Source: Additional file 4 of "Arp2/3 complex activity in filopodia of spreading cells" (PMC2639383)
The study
The authors let mouse embryonic fibroblasts (MEFs) attach to and spread on fibronectin-coated coverslips, and ask where the Arp2/3 complex, which nucleates branched actin networks, is found in the structures at the cell edge. They combine live imaging with antibody staining of the same cells after fixation.

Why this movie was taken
It is the live half of a live-then-fixed comparison. One MEF was filmed by DIC (transmitted light, no fluorescent marker) for 60 min of spreading, fixed on the stage and then stained for Arp2/3 complex; the staining is not in the movie. This is a single-panel crop around a thin projection from the cell edge, covering the last 3 min before fixation. Frames are 10 s apart; the printed clock runs from 0 to about 3 min. No drug treatment is described. No scale bar is shown. The authors define filopodia as thin projections that grow from the cell edge with tips moving relative to the cell body, and retraction fibres as projections left behind by retraction, with static tips.

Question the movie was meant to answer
How do the thin projection and its tip behave relative to the cell body in the minutes before fixation?

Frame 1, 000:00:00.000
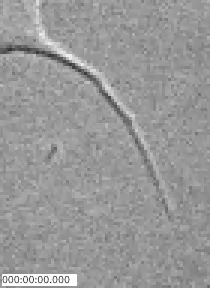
The fibroblast has drawn its edge out into one long, thin projection, and a single frame cannot tell whether the cell pushed it out or left it behind. A mouse fibroblast spreads on fibronectin by binding it through integrins while actin assembles against the membrane at its edge. In broad lamellipodia, the Arp2/3 complex nucleates new filaments as branches on existing ones, whereas filopodia contain bundled, mostly parallel filaments that elongate at the tip. A retraction fibre arises differently: the edge withdraws while adhesions hold some membrane and actin to the substrate. The two can look alike, so the test is tip motion relative to the cell body, before fixation and Arp2/3 staining.

At this moment the cell margin narrows at a flared base, with concave edges converging into the projection, which follows a broad curve with two slight kinks in its proximal half and thins until its DIC contrast fades at the far end. The flare suggests membrane tension or a margin that has pulled back, but a growing filopodium could also have a broad base. A fibre taut between only two anchors should be straight, so the curve means it is probably attached along its length or slack; the kinks could mark attachment points. DIC shows optical-path differences, so neither actin nor Arp2/3 can be identified here.

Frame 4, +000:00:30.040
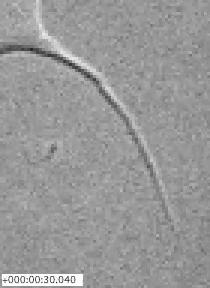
The projection appears to be lengthening from its far end while the cell body holds still, the behaviour expected of a filopodium rather than a retraction fibre. Its visible end lies slightly farther out in each successive frame, for a total gain of only about 5% of its length in 30 s. The flared base stays essentially in place, so margin withdrawal cannot explain the gain. In other cells, filopodia lengthen when actin subunits add to filament ends at the tip, often helped by formins or Ena/VASP proteins, faster than retrograde flow carries the bundle back. That is probably the process here, though DIC cannot show it.

The evidence is still thin: the end fades into the background, so a faint tip settling into focus could mimic slow growth. The shaft keeps its overall bend, with at most slight shifts in its outer half, which fits attachment nearer the base but does not prove it.

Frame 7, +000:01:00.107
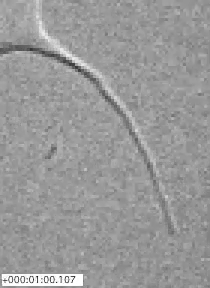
The projection has almost stopped lengthening, so this half-minute no longer separates a pausing filopodium from a static retraction fibre. Its far end gains at most 1-2% of the projection's length, nearly all in the first 10 s and close to the limit of detection, while the flared base and cell margin hold still. In filopodia elsewhere, a pause can mean that actin assembly at the tip only balances retrograde flow, or that both have slowed. In a retraction fibre, adhesion to fibronectin could hold the tip in place.

The far end also becomes more distinct with hardly any advance. The outermost stretch may be thickening or settling into the focal plane, and the latter would weaken my earlier reading of growth, since some of that gain could have been a faint tip becoming visible. The shaft keeps its overall curve, with only slight shifts, so there is no sign of buckling or the straightening expected if the cell pulled it taut.

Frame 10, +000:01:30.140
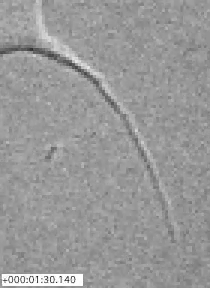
The projection is lengthening again, so the last half-minute looks more like a pause in a filopodium than the fixed tip of a retraction fibre. Its far end moves outward by a small step in each 10 s frame, adding roughly 3% to its length, while the cell margin creeps outward by far less on one side and stays put on the other. The tip is therefore advancing relative to the cell body. The outermost stretch is now fainter than at the start of the interval yet reaches farther, so a tip merely sharpening into focus is a weaker explanation than I suggested before.

Slow growth after a near-stop would fit actin assembly at the tip once more slightly outpacing retrograde flow, as known from filopodia elsewhere; either rate could have changed, and DIC shows neither. The shaft keeps its curve without straightening, so the gain probably comes from extension at the end rather than from a slack fibre being pulled out.

In the last frame the base begins to change too: a faint thickening appears in the concave angle between margin and shaft, on one side only. The cell may be starting to push a thin sheet out beside the projection, but one frame cannot establish that.

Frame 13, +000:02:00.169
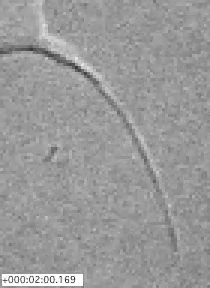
The cell now extends a thin sheet beside the projection's base while the tip keeps advancing, so it is protruding in two places at once. The sheet fills the concave angle between margin and shaft on one side, is plain within the first 10 s and persists through the interval, which makes it a real change of the edge. It is probably a small lamellipodial veil spreading along the filopodium. Arp2/3-branched actin usually builds such sheets, but Arp3-deficient fibroblasts can also advance cytoplasm between filopodia (PMC7882613), and relaxing membrane could look similar in DIC.

The tip creeps out by under 1% of the projection's length in the first 10 s, then takes larger steps, for a total of about 4% in 30 s. A fixed speck on the substrate barely moves and the margin is not withdrawing, so neither stage drift nor retraction accounts for the gain; this strengthens the reading of a filopodium. Net actin assembly at the tip probably drives it, since the shaft keeps its overall curve and so cannot have supplied the length by straightening.

The shaft near the base also loses about a quarter of its DIC contrast, continuing an earlier decline, while its outer half changes little. That part is probably becoming thinner or flatter, perhaps as cytoplasm moves into the sheet or toward the tip.

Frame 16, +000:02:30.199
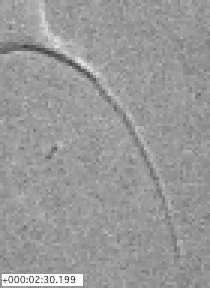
The projection keeps extending and the cell keeps filling the angle beside its base, so tip growth and sheet growth still run together. The tip gains little in the first 10 s, then makes a larger step; in the last 10 s it probably advances again by about 1%, although its end is so faint that this step is less certain. The net gain is roughly 3%, with the substrate speck nearly still, so stage drift cannot explain it. Actin assembly at the tip therefore probably still outpaces retrograde flow, which favours a filopodium.

The sheet becomes larger, reaching farther along the shaft and ending in a small bump partway out. In the last frame its outer part is faint and the sharp corner between margin and shaft looks rounded, which fits a very thin sheet spreading across the angle rather than a base that is narrowing. The margin on the sheet's side also creeps outward, while the opposite margin moves in slightly, so the base shifts a little toward the side where the sheet is growing. Neither movement is a withdrawal that would leave the projection behind. In rat fibroblasts spreading on fibronectin, lamellipodia advance over adhesions along filopodial shafts (PMC4167701); this sheet could be doing something similar, but adhesions are not visible here.

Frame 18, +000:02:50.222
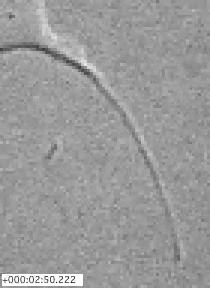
The projection's tip slows to a near-stop, while the thin sheet beside its base persists and becomes better defined. The visible end gains about 1-2% of the projection's length, nearly all of it in the first 10 s. The last stretch becomes more distinct with little further advance, so its earlier faintness was probably a contrast or focus change rather than retraction. This dense end now lies well beyond where the tip stood a minute ago, which a static fibre tip would not do. Actin assembly at the tip may now be close to balanced by retrograde flow; models of filopodial length treat a steady tip as that kind of balance (PMC4939473).

At the base, the sheet fills the concave angle between margin and shaft, ending in a small corner partway along the shaft. It began while the tip was still advancing, so the slowing tip did not set it off. It still resembles a small lamellipodial veil; relaxing membrane along the shaft could look similar, and DIC cannot tell them apart.

Over the sequence so far, the tip advanced with one clear pause from a base that moved much less, which favours a filopodium over a retraction fibre.

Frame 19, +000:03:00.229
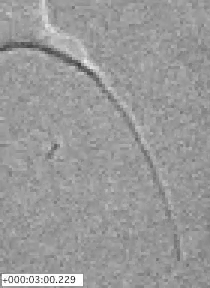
The cell keeps filling the angle beside the projection's base while the tip stays stalled, so in these last 10 s it gains area at the margin rather than length at the tip. The thin sheet between margin and shaft now has a clearer, outwardly bowed edge and still ends at the same corner on the shaft, so it has broadened rather than climbed farther along the shaft. A bowed edge fits outward push by a small lamellipodial veil, probably Arp2/3-branched actin, better than a taut membrane, which would tend to be concave. Relaxing membrane remains possible.

The tip shows no measurable advance or retraction, probably because actin assembly and retrograde flow are nearly balanced. The margin on the opposite side shifts slightly inward, too little to signal withdrawal. The stall does not undo the earlier bouts of extension: the cell approaches fixation with a projection that behaved as a slow filopodium, now paused.

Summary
A spreading fibroblast binds fibronectin through integrins while actin assembly pushes its edge outward. In filopodia studied elsewhere, tip assembly of bundled filaments competes with retrograde flow; lamellipodia use Arp2/3-branched networks. DIC shows only the resulting shapes.

The cell began with one long, curved projection on a flared base. Its tip advanced over the first 30 s, nearly stopped by 1:00, resumed by 1:30 and moved somewhat faster toward 2:00. It kept advancing, though faint at 2:30, until about 2:40, then stalled to 3:00. The projection lengthened by roughly 20% overall, while its base moved much less and the shaft kept the same curve. Tip assembly probably exceeded retrograde flow during the advances and nearly matched it during the stalls.

From about 1:30, while the tip was still growing, the cell filled the angle on one side of the base with a thin sheet. The sheet was plain by 1:40, grew again after 2:10 and expanded fastest in the last 10 s, with a bowed outer edge. It was probably a small lamellipodial veil, though relaxing membrane could look similar. Over the same period the shaft near the base lost about half its DIC contrast, so it probably thinned or flattened.

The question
The movie answers the question clearly for overall tip motion but only partly for second-by-second behaviour. The projection's tip moves outward relative to the cell body, as the 0:00, 1:00, 2:00 and 3:00 frames show. The nearly stationary substrate speck argues against stage drift, the unchanged curve argues against a slack fibre being straightened, and the margin does not retreat enough to explain the gain. By the authors' definition, the projection behaves as a filopodium rather than a retraction fibre. From 2:40 to 3:00 its tip is essentially static, so this stretch alone could be misread as a retraction fibre. The faint tip limits precise rates, and the movie shows neither how the projection first formed nor where Arp2/3 sits.

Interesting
1. The cell expands a sheet beside the shaft, starting while the tip still advances (about 1:30) and fastest during the final stall. The tip's stall therefore did not start the sheet. The projection may guide a veil: Arp3-deficient fibroblasts use long filopodia as tracks for advancing cytoplasm (PMC7882613), so even a veil need not depend on Arp2/3. I am confident of the order but not of any causal link. Imaging labelled actin and Arp2/3 in many cells, with acute Arp2/3 inhibition, would test this.

2. The tip advances in two bouts separated by a near-stop of about 30 s, and ends in a second stall. Assembly may fluctuate, or retrograde flow may couple intermittently to adhesions. I am confident of the first pause and moderately so of the last, which lasts only 20 s. Speckle imaging of actin with a tip marker such as VASP, at shorter intervals, could separate assembly from flow.

3. The shaft near the base thins while the projection lengthens and the sheet spreads, and the outer shaft changes little. Cytoplasm or membrane stored near the base may be moving into the sheet or the growing end. The loss of contrast is clear; its cause is a guess, and a small focus change may contribute. A volume dye with a membrane label would test it.

4. The projection keeps its curved path while growing, and new length continues the curve. Adhesions along the shaft may hold it, or the actin bundle may be intrinsically bent. The persistent curve is clear; its cause is a guess. Interference reflection imaging, labelled adhesion proteins and laser cutting of the shaft would test for attachment and tension.

